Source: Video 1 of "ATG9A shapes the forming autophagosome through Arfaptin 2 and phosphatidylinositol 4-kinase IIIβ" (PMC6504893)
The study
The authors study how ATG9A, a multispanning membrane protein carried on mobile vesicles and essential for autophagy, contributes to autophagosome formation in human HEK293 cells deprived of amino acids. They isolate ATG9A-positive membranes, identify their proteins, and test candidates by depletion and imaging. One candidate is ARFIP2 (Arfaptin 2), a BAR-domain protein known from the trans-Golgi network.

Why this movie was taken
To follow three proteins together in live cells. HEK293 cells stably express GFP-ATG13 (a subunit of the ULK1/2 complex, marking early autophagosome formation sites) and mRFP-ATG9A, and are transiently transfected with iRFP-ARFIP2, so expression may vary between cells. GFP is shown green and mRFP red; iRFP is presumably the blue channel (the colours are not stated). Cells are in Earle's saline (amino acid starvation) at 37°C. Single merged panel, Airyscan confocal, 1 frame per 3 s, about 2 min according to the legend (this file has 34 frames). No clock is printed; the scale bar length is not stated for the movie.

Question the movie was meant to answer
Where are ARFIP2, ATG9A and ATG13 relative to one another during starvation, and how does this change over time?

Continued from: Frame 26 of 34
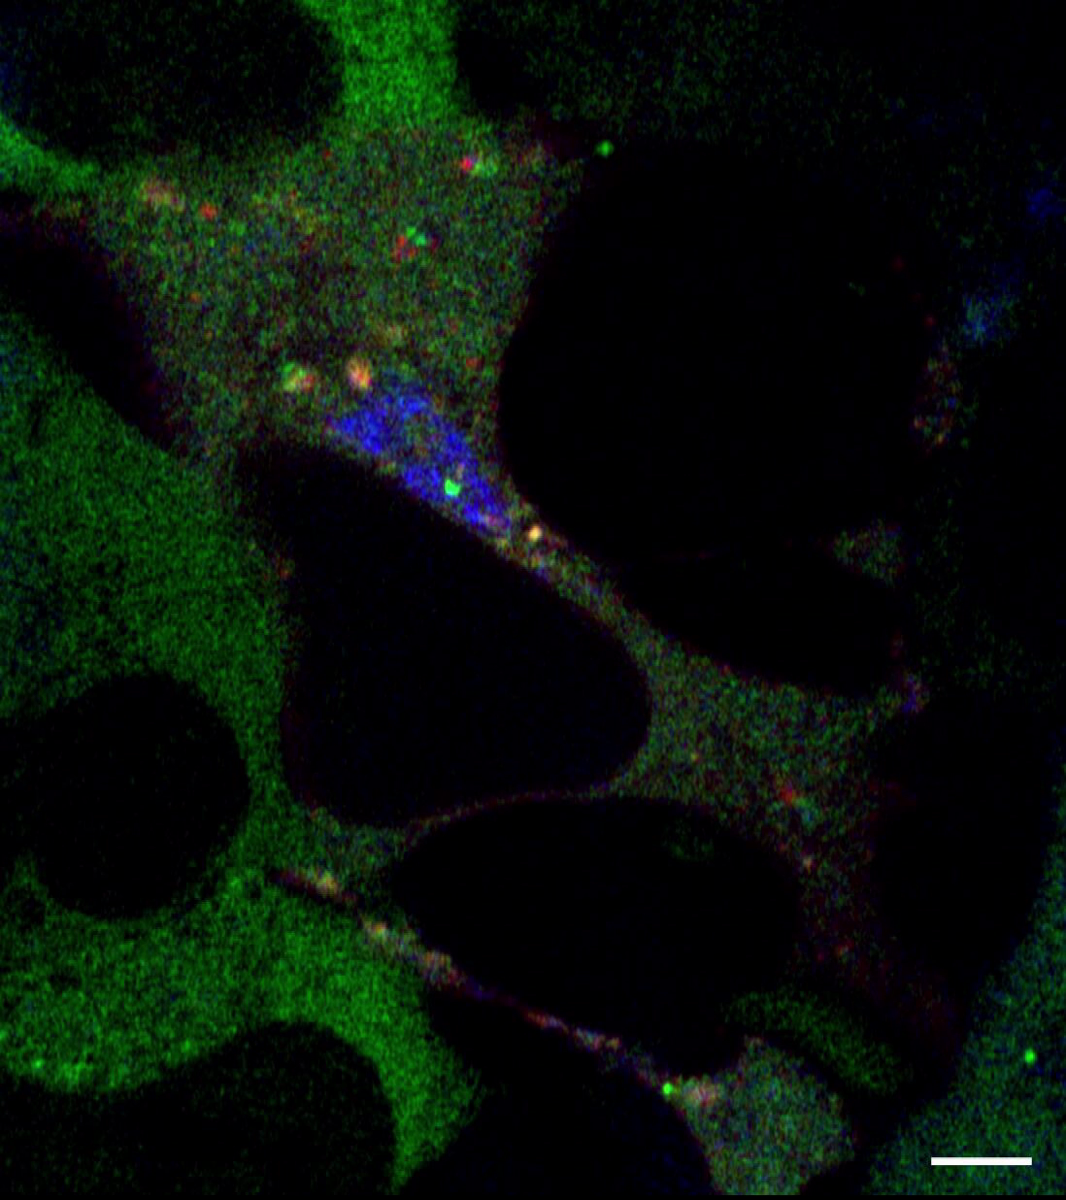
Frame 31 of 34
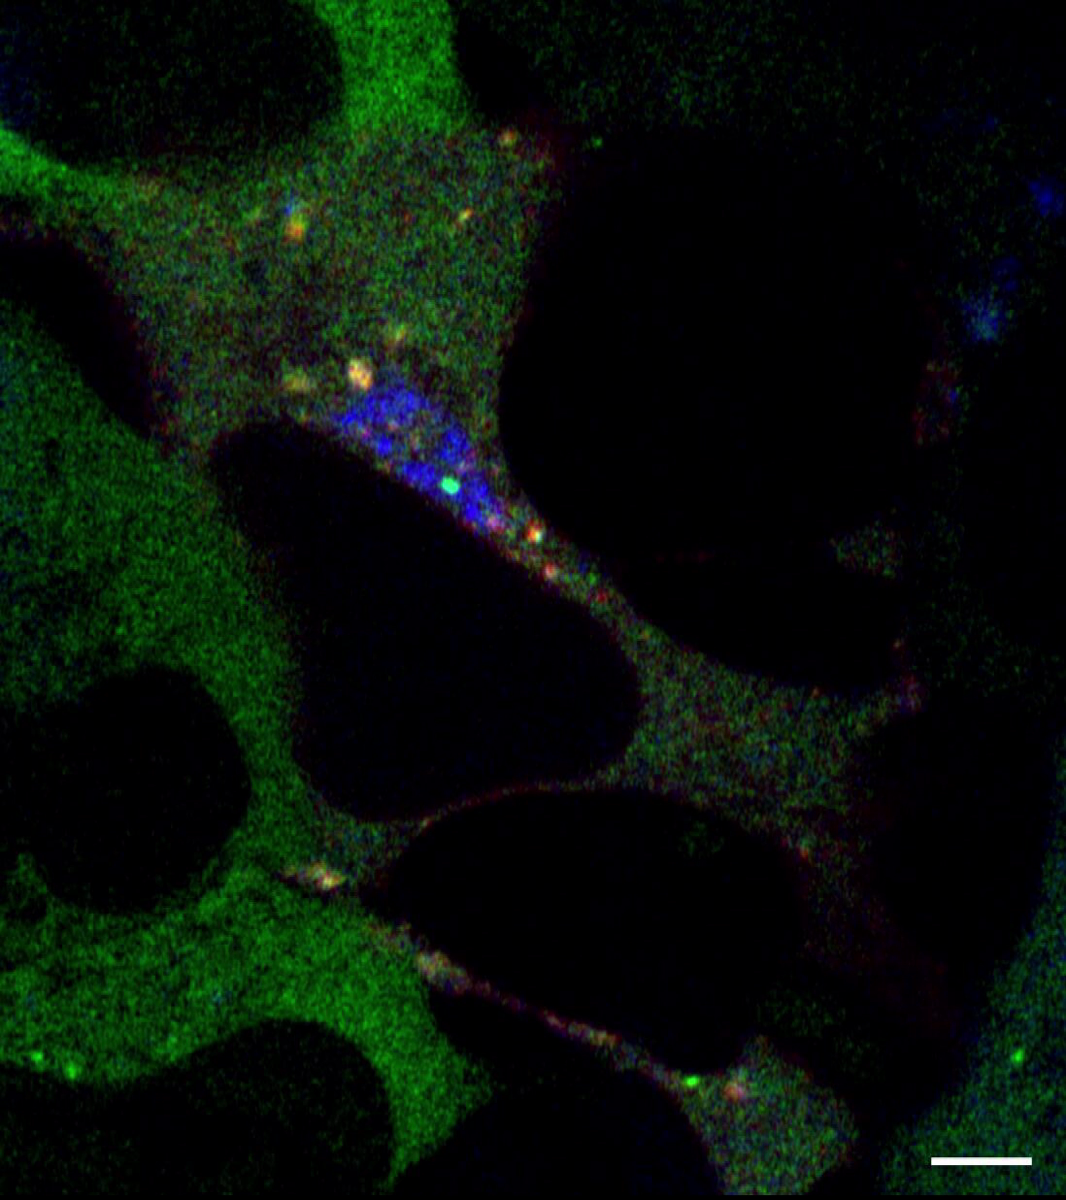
ATG9A and ATG13 now look more like passengers on one carrier than separate membranes meeting. The carrier that left the Golgi region slows after about frame 28 and lingers in the cytoplasm, and its two signals go from visibly offset to one compact spot by frame 31. Sequential channel capture would separate the signals only while the carrier moved, so this favours shared transport, though tethered vesicles could also draw together.

A second mobile cluster strengthens the case for ARFIP2 leaving the Golgi. ARFIP2 lies with or beside ATG9A there in several frames, and beside an ATG9A/ATG13 spot at the end, but its partners change and it could be neighbouring vesicles.

The triple-positive body recovers at frame 28 from a brief dip, mainly in ATG13 and ATG9A, but only to levels it had earlier, so this is more likely a focus or shape change than accumulation. The ATG13 spot within the ARFIP2 compartment holds its place and keeps gaining signal until about frame 29, reaching roughly two and a half times its level in the first 30 s, then levels off. With little ATG9A, it behaves as a site where ATG13 has been recruited rather than a carrier.

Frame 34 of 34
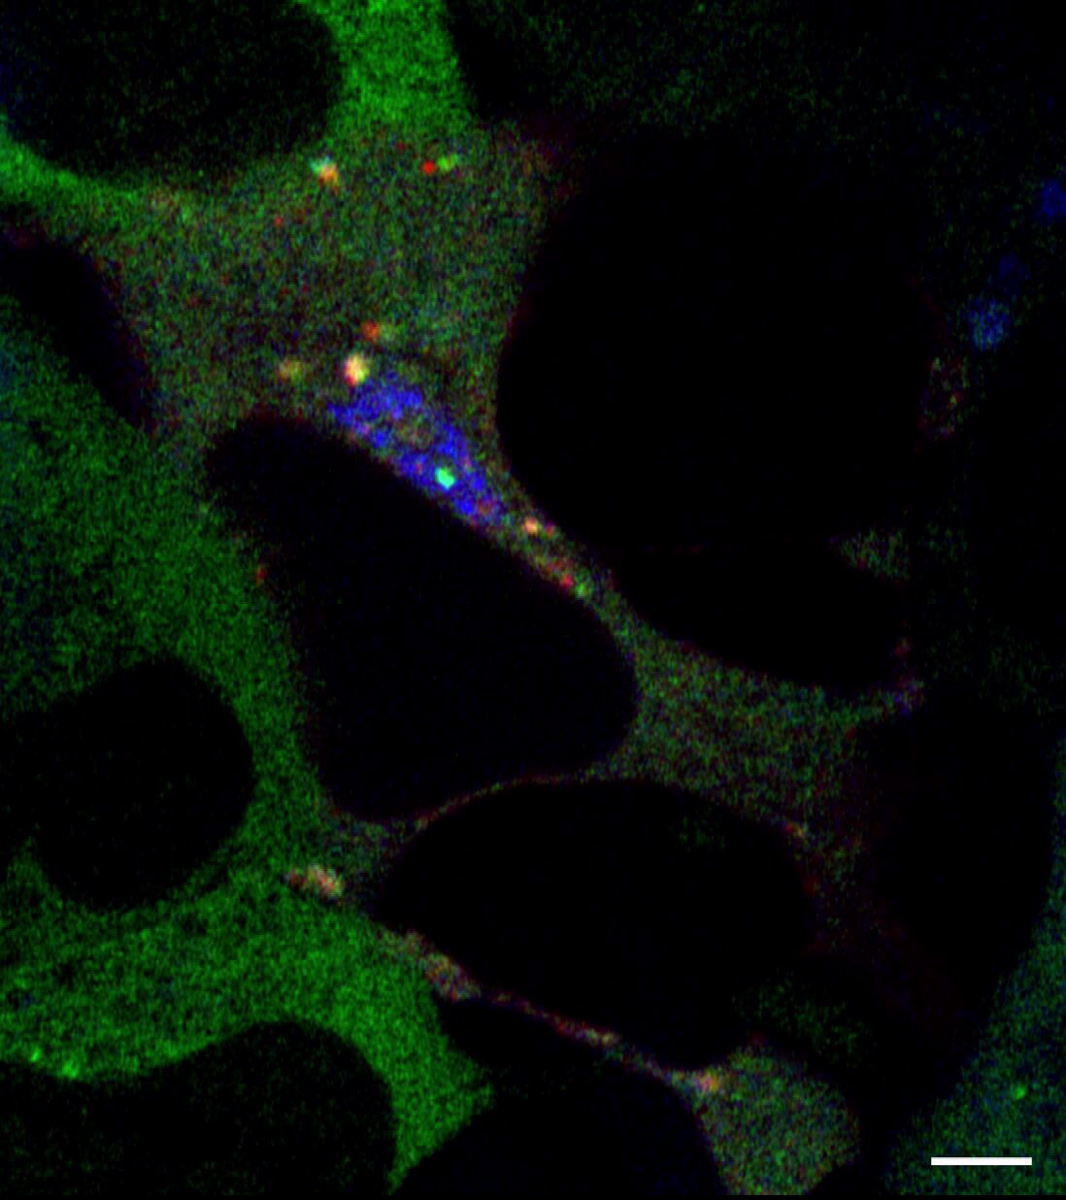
ARFIP2 now gives its clearest sign of travelling with ATG9A and ATG13 away from the Golgi. The mixed cluster moves toward the upper cell edge and slows there, all three signals staying together over about 9 s. ARFIP2 and ATG13 lie ahead of ATG9A while the cluster moves and close on it as it slows. Read as ATG9A, then ATG13, then ARFIP2, the positions follow one nearly continuous path, which is what a single carrier captured channel by channel would give, and the body that stays beside the Golgi shows no fixed ATG9A-to-ATG13 offset. Tightly tethered vesicles would look the same.

A second ATG9A/ATG13 pair advances along that edge: ATG13 leads until frame 33, then ATG9A. A brief reversal of the carrier would produce this swap, as seen earlier at the same edge, so it does not by itself argue for two membranes. The compact carrier seen at frame 31 can no longer be followed.

The bright ATG13 spot within the ARFIP2 compartment and the triple-positive body both persist. Most ARFIP2 therefore stays juxtanuclear while a small pool probably moves with ATG9A. Delivery to a forming autophagosome is not shown.

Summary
Amino acid loss relieves mTORC1 inhibition of the ULK complex, so ATG13 gathers where phagophores can form while ATG9A circulates on small membranes that can visit those sites. Over about 99 s at the stated frame interval, this cell kept most ARFIP2 in a juxtanuclear, probably trans-Golgi, compartment. ATG13 puncta were present from the start. One at the compartment's edge was steady for 15 s, lost about a third to a half of its signal in one step by 18 s and was indistinguishable by 60 s, through disassembly or focus loss. Another, overlapping the compartment, grew from about 45 s to roughly two and a half times its early signal by 84 s and then levelled off. A body carrying all three signals stayed beside the Golgi throughout, with fluctuations but no lasting gain.

ATG9A puncta moved within single 3 s intervals, probably along microtubules. Several travelled with ATG13 and ARFIP2: one moved off from near the Golgi at about 15–24 s, bodies in the neck between the nuclei moved toward the Golgi at about 15–36 s, another carrier left near 70 s, and a mixed cluster reached the upper cell edge by 99 s. On the far side of the nuclei, an ATG9A body with ARFIP2 came up to an existing ATG13 spot, stayed beside it for about 12 s (frames 13–17), and then moved off with it. No autophagosome was seen to form.

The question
The movie answers this largely, for location and timing. Most ARFIP2 stays juxtanuclear, while a small pool lies on ATG9A membranes: in the stationary body (frames 1–34) and on mobile ones (frames 1–4, 6–9, 12–18, 24–25 and 28–34). Away from the Golgi, about a fifth of bright ATG9A puncta, counted frame by frame, had ARFIP2 on or close to them, against about 1% expected by chance; about 30% had ATG13, against about 3%. Moving carriers show ATG13 and ARFIP2 ahead of ATG9A by amounts that match the carrier's own movement, so capture of one carrier channel by channel explains most such offsets. The contact at frames 13–17 is different: the ATG13 spot was already in place, the bodies were nearly still, and ARFIP2 was with ATG9A. ARFIP2 on ATG9A membranes therefore meets ATG13-positive structures transiently. Other work also places ARFIP2 on ATG9A vesicles (PMC7617826).

Tethered vesicles and a single carrier cannot always be told apart, and one focal plane leaves appearance and loss uncertain. The movie does not show ARFIP2 being delivered to a growing phagophore or being required for one, and ARFIP2 is transiently expressed from a plasmid.

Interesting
1. The ATG13 spot within the ARFIP2 compartment grows for about 40 s (frames 15–29) with little ATG9A and no added ARFIP2 beyond the surrounding compartment. It could be an assembly site on ER close to the trans-Golgi, or an ATG13 aggregate. In other live starved HEK293 cells, only about half of ATG13 particles arose clearly near ATG9 vesicles (PMC4987534), so a site with little ATG9A is plausible. Growth is well supported, function is not. Volume imaging with ER, WIPI2 and LC3 markers would test it.

2. ATG13 appears to move over long distances with ATG9A, although it is usually pictured at relatively fixed ER-associated sites. ATG9A's tail binds the ATG13–ATG101 dimer (PMC9931213), so part of the ULK complex may ride on ATG9A membranes, or autofluorescent endosomes may mimic this. Confidence in shared movement is moderate to high, in its meaning low to moderate. Simultaneous multicamera imaging, single-label controls and nocodazole would help.

3. A thin cell process holds beads of ATG9A and ARFIP2 signal throughout, and a bright ATG13 spot is present at its junction with a wider region in most frames from about 10 to 31, shifting within a small area and gone by frame 33. The process may concentrate traffic or host a brief peripheral assembly. The signals are fairly clear, but their meaning is speculative. Tracking with microtubule and endosome markers, and correlative electron microscopy, could identify these membranes.

